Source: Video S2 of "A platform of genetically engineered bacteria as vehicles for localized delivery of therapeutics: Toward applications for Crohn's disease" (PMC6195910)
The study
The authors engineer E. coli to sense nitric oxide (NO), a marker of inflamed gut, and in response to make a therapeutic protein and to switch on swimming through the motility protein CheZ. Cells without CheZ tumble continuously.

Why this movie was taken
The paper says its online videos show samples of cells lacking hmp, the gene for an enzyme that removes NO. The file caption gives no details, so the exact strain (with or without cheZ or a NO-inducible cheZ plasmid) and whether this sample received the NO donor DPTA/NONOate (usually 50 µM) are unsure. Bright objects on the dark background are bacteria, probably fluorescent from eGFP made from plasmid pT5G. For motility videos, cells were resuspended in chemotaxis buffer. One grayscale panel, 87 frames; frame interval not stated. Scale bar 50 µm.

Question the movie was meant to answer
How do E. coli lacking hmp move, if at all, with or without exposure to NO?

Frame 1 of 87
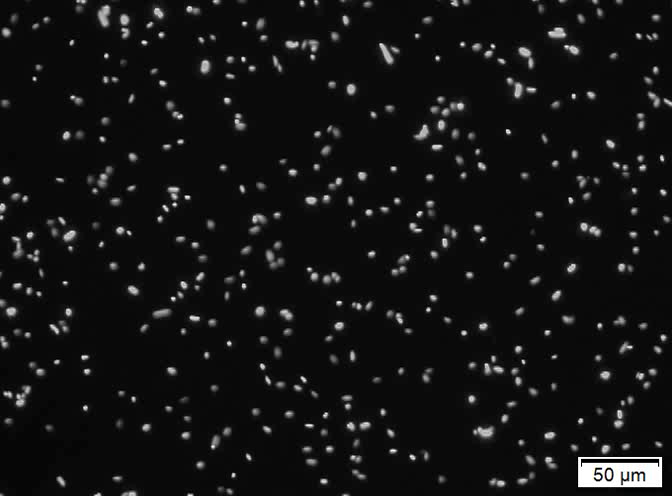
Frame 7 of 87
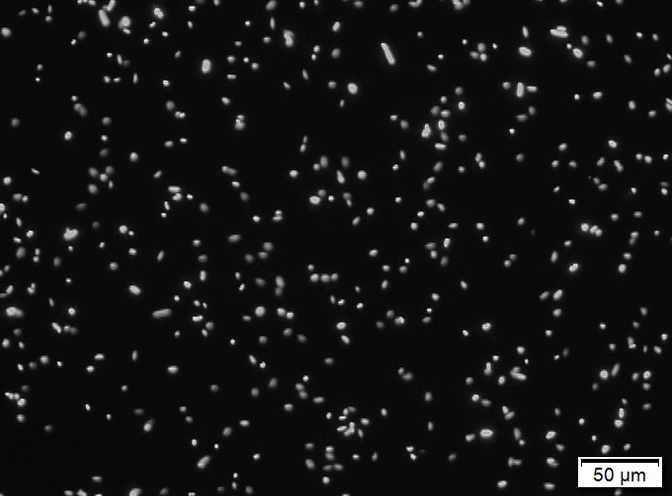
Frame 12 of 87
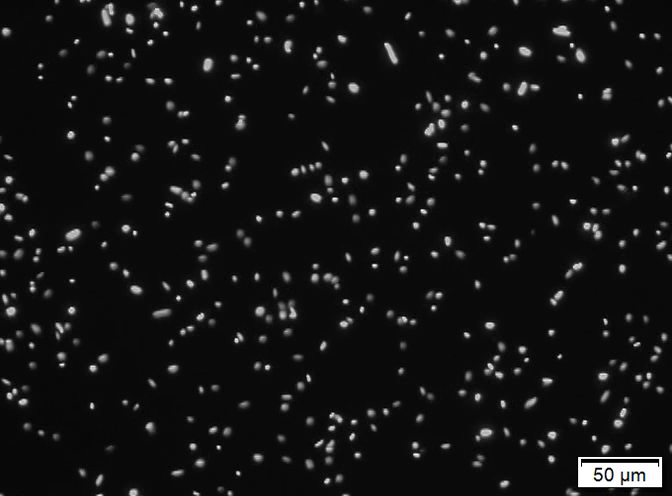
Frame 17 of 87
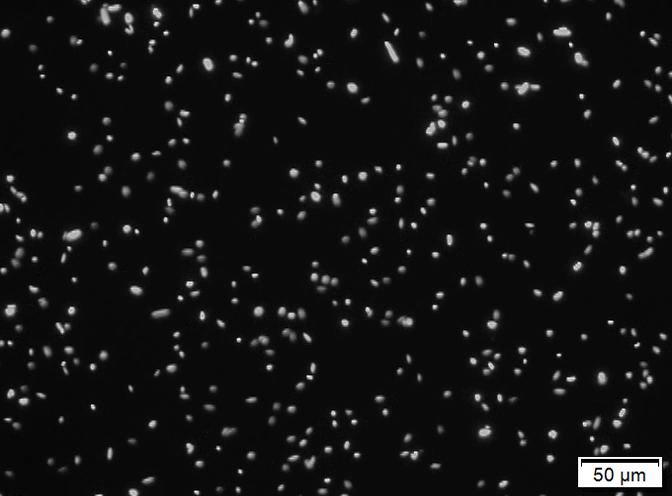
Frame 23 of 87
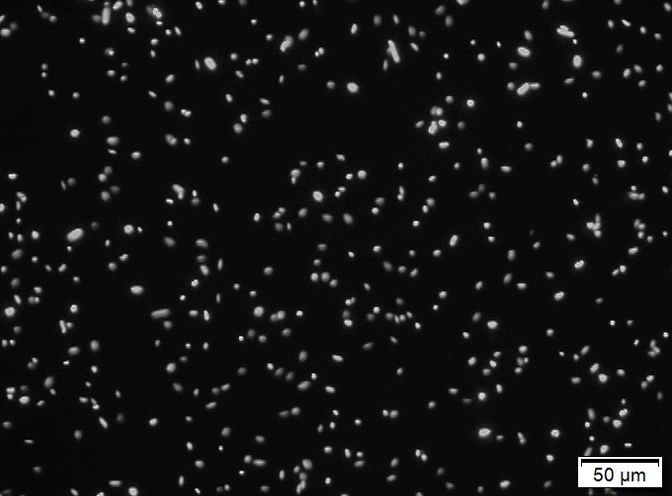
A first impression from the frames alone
Motility looks nearly all-or-none, and the non-swimmers do not look like CheZ-deficient tumblers. Seen: about half the cells make smooth runs. The other half stay fixed or creep together with little erratic motion. Known: cells without CheZ still turn their motors and should tumble actively, jiggling and changing orientation. Inference: the silent half is better explained by a fault upstream of the CheY/CheZ switch, such as missing flagella, lost proton-motive force or adhesion. A NO-to-CheZ circuit could not rescue such cells, so they would cap any population-level response.

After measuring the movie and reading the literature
Half the bacteria swim, most others drift passively
In this movie about half the bacteria do not swim; most of those (158 of 253 tracked) wobble about as little as the immobile cells in another movie of the paper, but a minority are clearly livelier, and the strain almost certainly has a normal cheZ gene, so no tumbling mutant behaviour was expected.

The test the first reader asked for does not come out clean. Non-swimmers in this movie jitter and rotate more than the immobile cells of S1 (rotation 8.2 against 5.4 degrees over two time units, p=8e-5), and 12 of 32 measurable cells exceed the S1 99th percentile. The cheZ-null movie S4 gives 20.4 degrees, but with 22 cells the difference from the main movie is not significant (p=0.06). My earlier contrast used S4 cells chosen for high jitter and was too favourable.

What survives is narrower. About half of the objects do not move: 46-53% stay in place without any tracking, against 88-93% in S1, and tracking agrees. Of 253 non-swimming tracks, 158 lie in the passive range set by S1, 31 are pinned, 31 are borderline and 33 clearly active. S1 has 0 clearly active of 321 and S4 has 58 of 202. A mixture fit puts 68% of unpinned non-swimmers in the passive class, but needs the S1 jitter raised 1.3-fold; stirring by swimmers or cell size could do that, untested. Low jitter is not specific either: 134 of 202 S4 non-swimmers also lie at or below the limit, 89 of them pinned. Speeds show a trough rather than an empty gap, and the shared creep is drift.

I therefore favour mostly unpowered cells (0.7), with a livelier minority that may be tethered, hindered or mixed-state. The cause is untested: no flagellar stain or energy readout exists here.

The CheZ-circuit inference misses its target. The supplement assigns S1-S2 to RM15 and S3-S4 to RM16, and RM15 has genomic cheZ and only the GFP plasmid. No tumbling was due. The listed order also seems swapped within each pair: nominally uninduced S1 and S3 are motionless, nominally induced S2 and S4 move, against the stated effect of NO. Alphabetical upload would explain it (inference).

I viewed Figs 1, 2, 3, 7 and S1. They plot mean speeds, ratios and rose plots, never the share of non-motile cells. Such mixtures are ordinary in E. coli, and a related study discounted stationary particles. What remains is a count for one field per condition and a caution: averages over moving cells may overstate what a CheZ switch can recruit. Whether still cells could respond was not tested.

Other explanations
1. CheZ-deficient tumblers: strain has cheZ whichever list order holds; 33/253 clearly active versus 58/202 in S4. 0.03 for the bulk. Rotation alone does not exclude tumbler-like motion in a minority (12 of 32).
2. Powered but hindered, wobbling or tethered cells, or tracks mixing states: fits the 64 above-range tracks (25%) and the raised rotation. 0.2 that this holds for most non-swimmers.
3. Passive cells stirred by neighbouring swimmers, or smaller cells than in S1: would explain the 1.3-fold scale; not tested, compatible with the main reading.
4. Adhesion: 31 of 253 pinned (12%), so a minority; 0.05 as main cause.
5. S2 is the NO-treated sample as literally listed: contradicts 'lose all motility' and leaves immobile S1 as untreated. 0.07.
6. Tracking, dropped frames or drift making the split: rejected by the tracking-free count and time correction.

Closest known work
Nearest: PMC11836070 (passages opened): measures the fraction of swimming E. coli cells, shows it depends on flagellar gene expression, and describes splits into near-negative and positive cells at low expression. Same kind of mixture; different K-12 strain, no hmp. Left as new: only the count for this strain and movie, and the video order mismatch.
PMC5947916 (passages opened): same kind of CheZ switch, eGFP cells; states that stationary particles were discounted in its movies without GFP plasmids and that GFP burden was suspected. No size of that class in the passages read.
PMC5259725 (passages opened): flagellar number varies between cells and is low in slow growth; RP437.
PMC6195910 (source, opened): averages only.
TumbleScore (Pottash 2017): searched, not found, not opened; whether it drops still cells is unchecked.

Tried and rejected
Rotation comparison against S4 cells preselected for high jitter (circular; replaced). Claim that only 1 of 421 tracks is pinned: local drift subtraction hides pinned cells; flow-insensitive count is 31 of 253. Plain path speed classes (flow confound). MSD exponents (flow, codec). Absolute diffusion (frame interval unknown). Brightness and size as predictors. State switching (low sensitivity). Circling handedness (48%, uninformative). Searches on NO and motility, stirring by swimmers and W3110 flhDC gave nothing closer.

